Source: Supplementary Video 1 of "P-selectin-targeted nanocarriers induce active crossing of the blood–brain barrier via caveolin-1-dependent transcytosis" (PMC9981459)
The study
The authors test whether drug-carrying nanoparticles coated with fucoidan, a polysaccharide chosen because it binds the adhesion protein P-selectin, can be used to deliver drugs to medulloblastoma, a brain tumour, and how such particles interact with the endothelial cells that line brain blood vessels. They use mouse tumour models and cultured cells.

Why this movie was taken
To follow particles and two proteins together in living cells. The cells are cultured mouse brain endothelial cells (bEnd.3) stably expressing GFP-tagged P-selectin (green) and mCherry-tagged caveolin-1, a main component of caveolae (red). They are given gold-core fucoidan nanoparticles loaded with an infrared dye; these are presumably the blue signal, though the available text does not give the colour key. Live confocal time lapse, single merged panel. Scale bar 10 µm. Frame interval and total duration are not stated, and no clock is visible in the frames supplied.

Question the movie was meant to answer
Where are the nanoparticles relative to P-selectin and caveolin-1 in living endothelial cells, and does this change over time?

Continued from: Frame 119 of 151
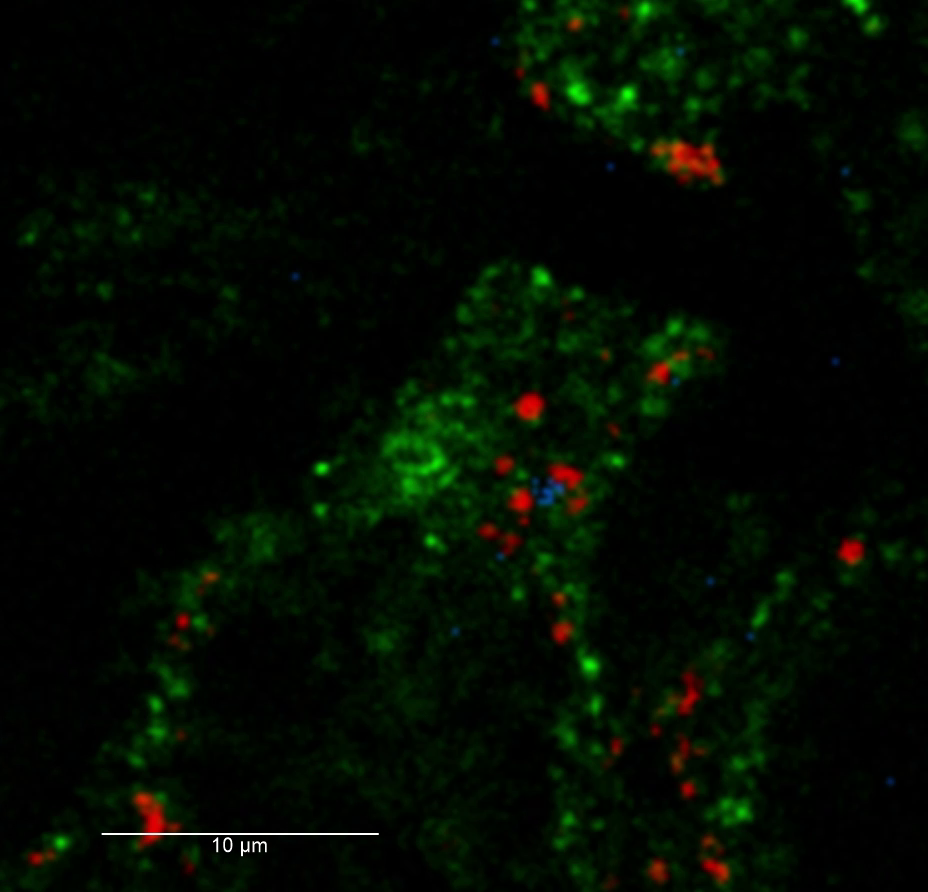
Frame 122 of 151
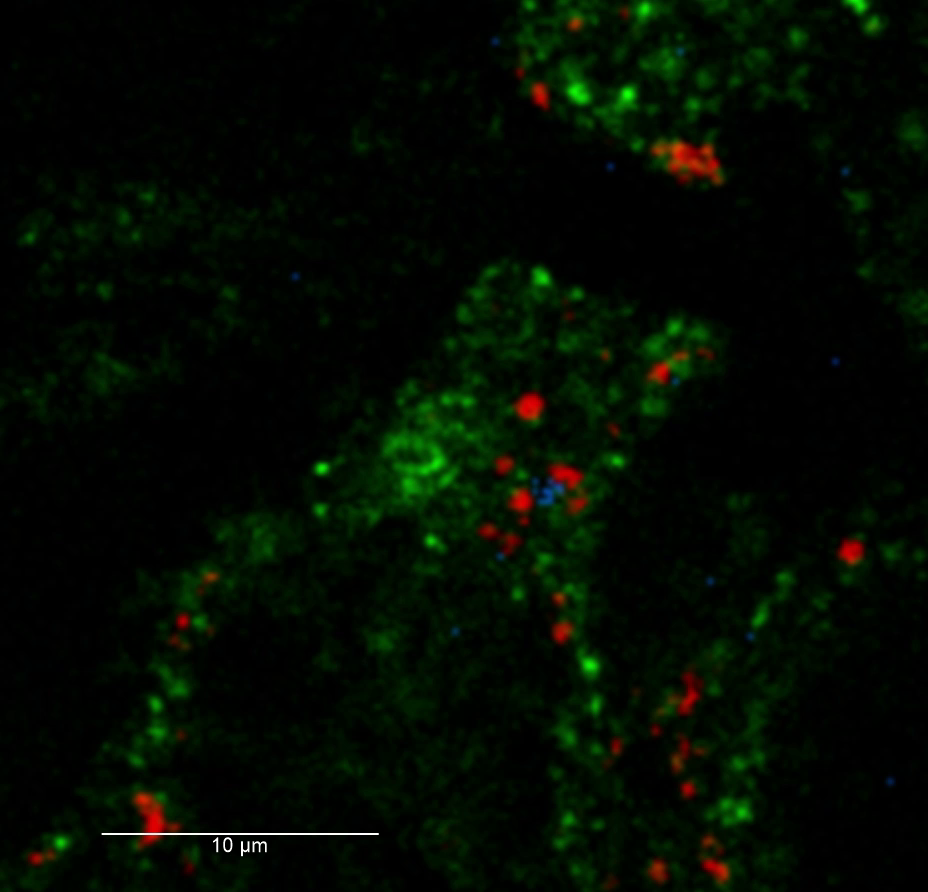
The endothelial cells show no new traffic: P-selectin grains, caveolin-1 bodies, the particle group and even the isolated specks outside the cells repeat in place. The same exposure is almost certainly still being held, so the particles' position among the caveolin-1 bodies remains a single moment.

The held view does refine the P-selectin ring. It is an oval, uneven loop with a shorter curved strand alongside, set in the P-selectin-rich area next to the probable nucleus. That arrangement fits folded Golgi or recycling membranes, which newly made or internalised P-selectin would pass through, somewhat better than the single membrane of a large vacuole, though without a Golgi or endosome marker this is a guess. The particles lie several micrometres away, flanked by three caveolin-1 bodies, so they are not detectably entering this P-selectin pool. They remain distinct grains, mostly between those bodies rather than inside them, which leaves caveolar uptake unproven.

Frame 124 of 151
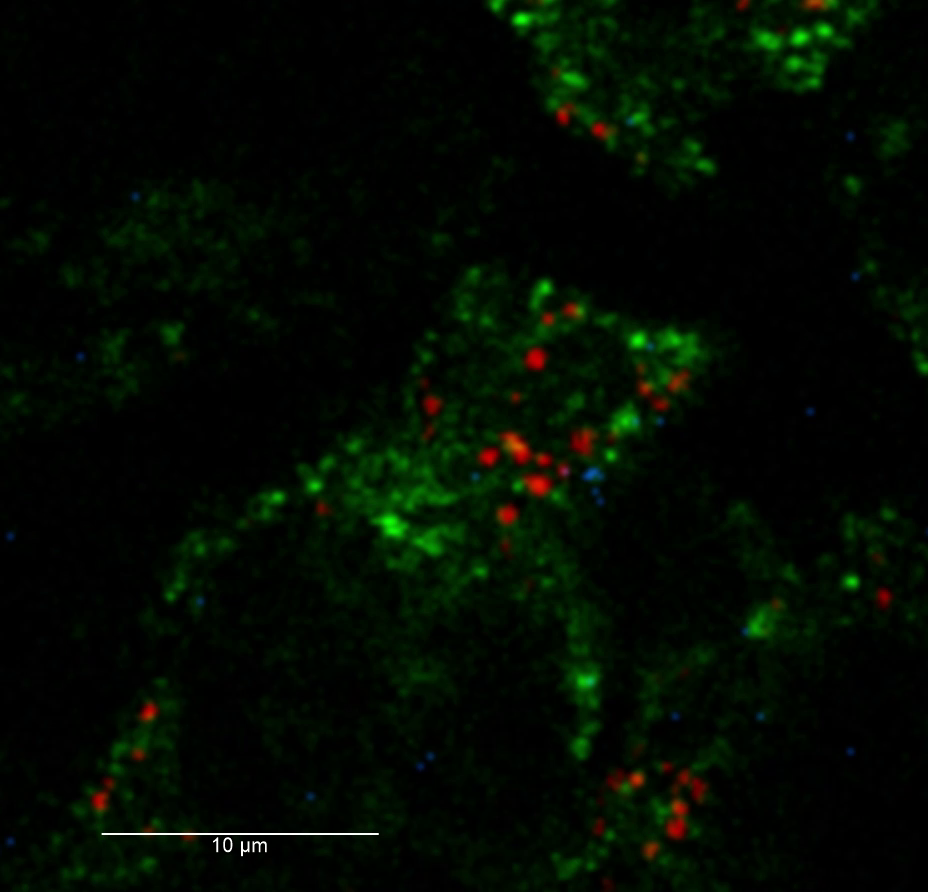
The endothelial cells here are back in the first exposure of the movie, so no new trafficking is shown. Every P-selectin grain, caveolin-1 spot and particle lies where it did at the start, including the particle-sized speck on a caveolin-1 spot, and so do the isolated specks outside the cells, which never recurred between the other exposures. Living membranes would not return to such an arrangement by chance; the recording has started over.

The apparent separation of the particles from the caveolin-1 bodies, the replacement of the P-selectin ring by strands and the loss of the upper cell's caveolin-1 cluster are therefore jumps back in time, not events in the cells. The last state actually recorded is the particle group lying among caveolin-1 bodies, mostly outside them and without strong P-selectin. What the particles did next, whether they stayed there, entered those bodies or left, is not shown.

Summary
Fucoidan particles should engage P-selectin on these brain endothelial cells, whose caveolin-1 marks a possible uptake route. P-selectin formed a granular network, and caveolin-1 formed larger, probably endosome-like bodies. Both rearranged across 23 distinct exposures, each held for several movie frames; real times are unknown. One compact particle group recurred in the central cell. It lay near both proteins at first (frames 1–27) and stayed locally while caveolin-1 bodies clustered nearby (frame 47). P-selectin covered nearly half of it in four successive exposures (about frames 58–77) and again at frame 88; between these, caveolin-1 overlapped it (frames 78–87). It then appeared about 1.6 µm farther into the cell, squarely overlapping a caveolin-1 cluster (frames 98–102), and afterwards bordered such bodies (to frame 123). Frames 124–151 hold the first exposure again and add no evidence.

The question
The movie answers partly. The particles meet both proteins, but mostly at different times: strong overlap with one came without the other. P-selectin overlap lasted longest, and late exposures favour caveolin-1 proximity, without a steady handover. Overlaps this strong would rarely arise from random placement in this cell, whereas lying within a micrometre means little, because about two-fifths of the cell lies that close to a caveolin-1 body. Isolated specks are about as dense outside cells as inside, so they are not evidence of binding. Because the group was not tracked continuously, different particles may have been in focus. Overlap in one optical plane cannot prove binding or distinguish surface from interior. Overexpressed caveolin-1-mCherry is known to reach endolysosomes (PMC5144149), so meeting large caveolin-1 bodies need not mean entry through caveolae. Caveolar uptake is unproven; clock times, a channel key and z-stacks would help.

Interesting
1. Large caveolin-1 bodies repeatedly gather and separate (frames 21, 44, 67, 111), suggesting endosome tethering or transport rather than stable fusion. I am fairly confident of the rearrangement but not of their identity; many may be endolysosomes degrading excess tagged protein. Test with endogenously tagged caveolin-1, cavin-1, Rab7 and LAMP1 markers, fast 3D imaging and nocodazole.

2. Caveolin-1 at the upper cell's edge fluctuates strongly from exposure to exposure, extensive at frame 21, sparse at frames 67 and 95, and gathered at frames 111 and 119, without a compact particle group there. This could reflect membrane tension or edge movement. I am moderately confident of the change, though focus could contribute. Test by imaging membrane and cavin-1 during stretch or osmotic swelling.

3. P-selectin appears mainly as a granular network, and forms an uneven loop near the probable nucleus around frames 119–122, rather than obvious rod-shaped storage granules. It may be largely in Golgi or recycling membranes; my confidence is low. Test with von Willebrand factor, Golgi and Rab11 markers, surface-antibody labelling, and thrombin or histamine stimulation.

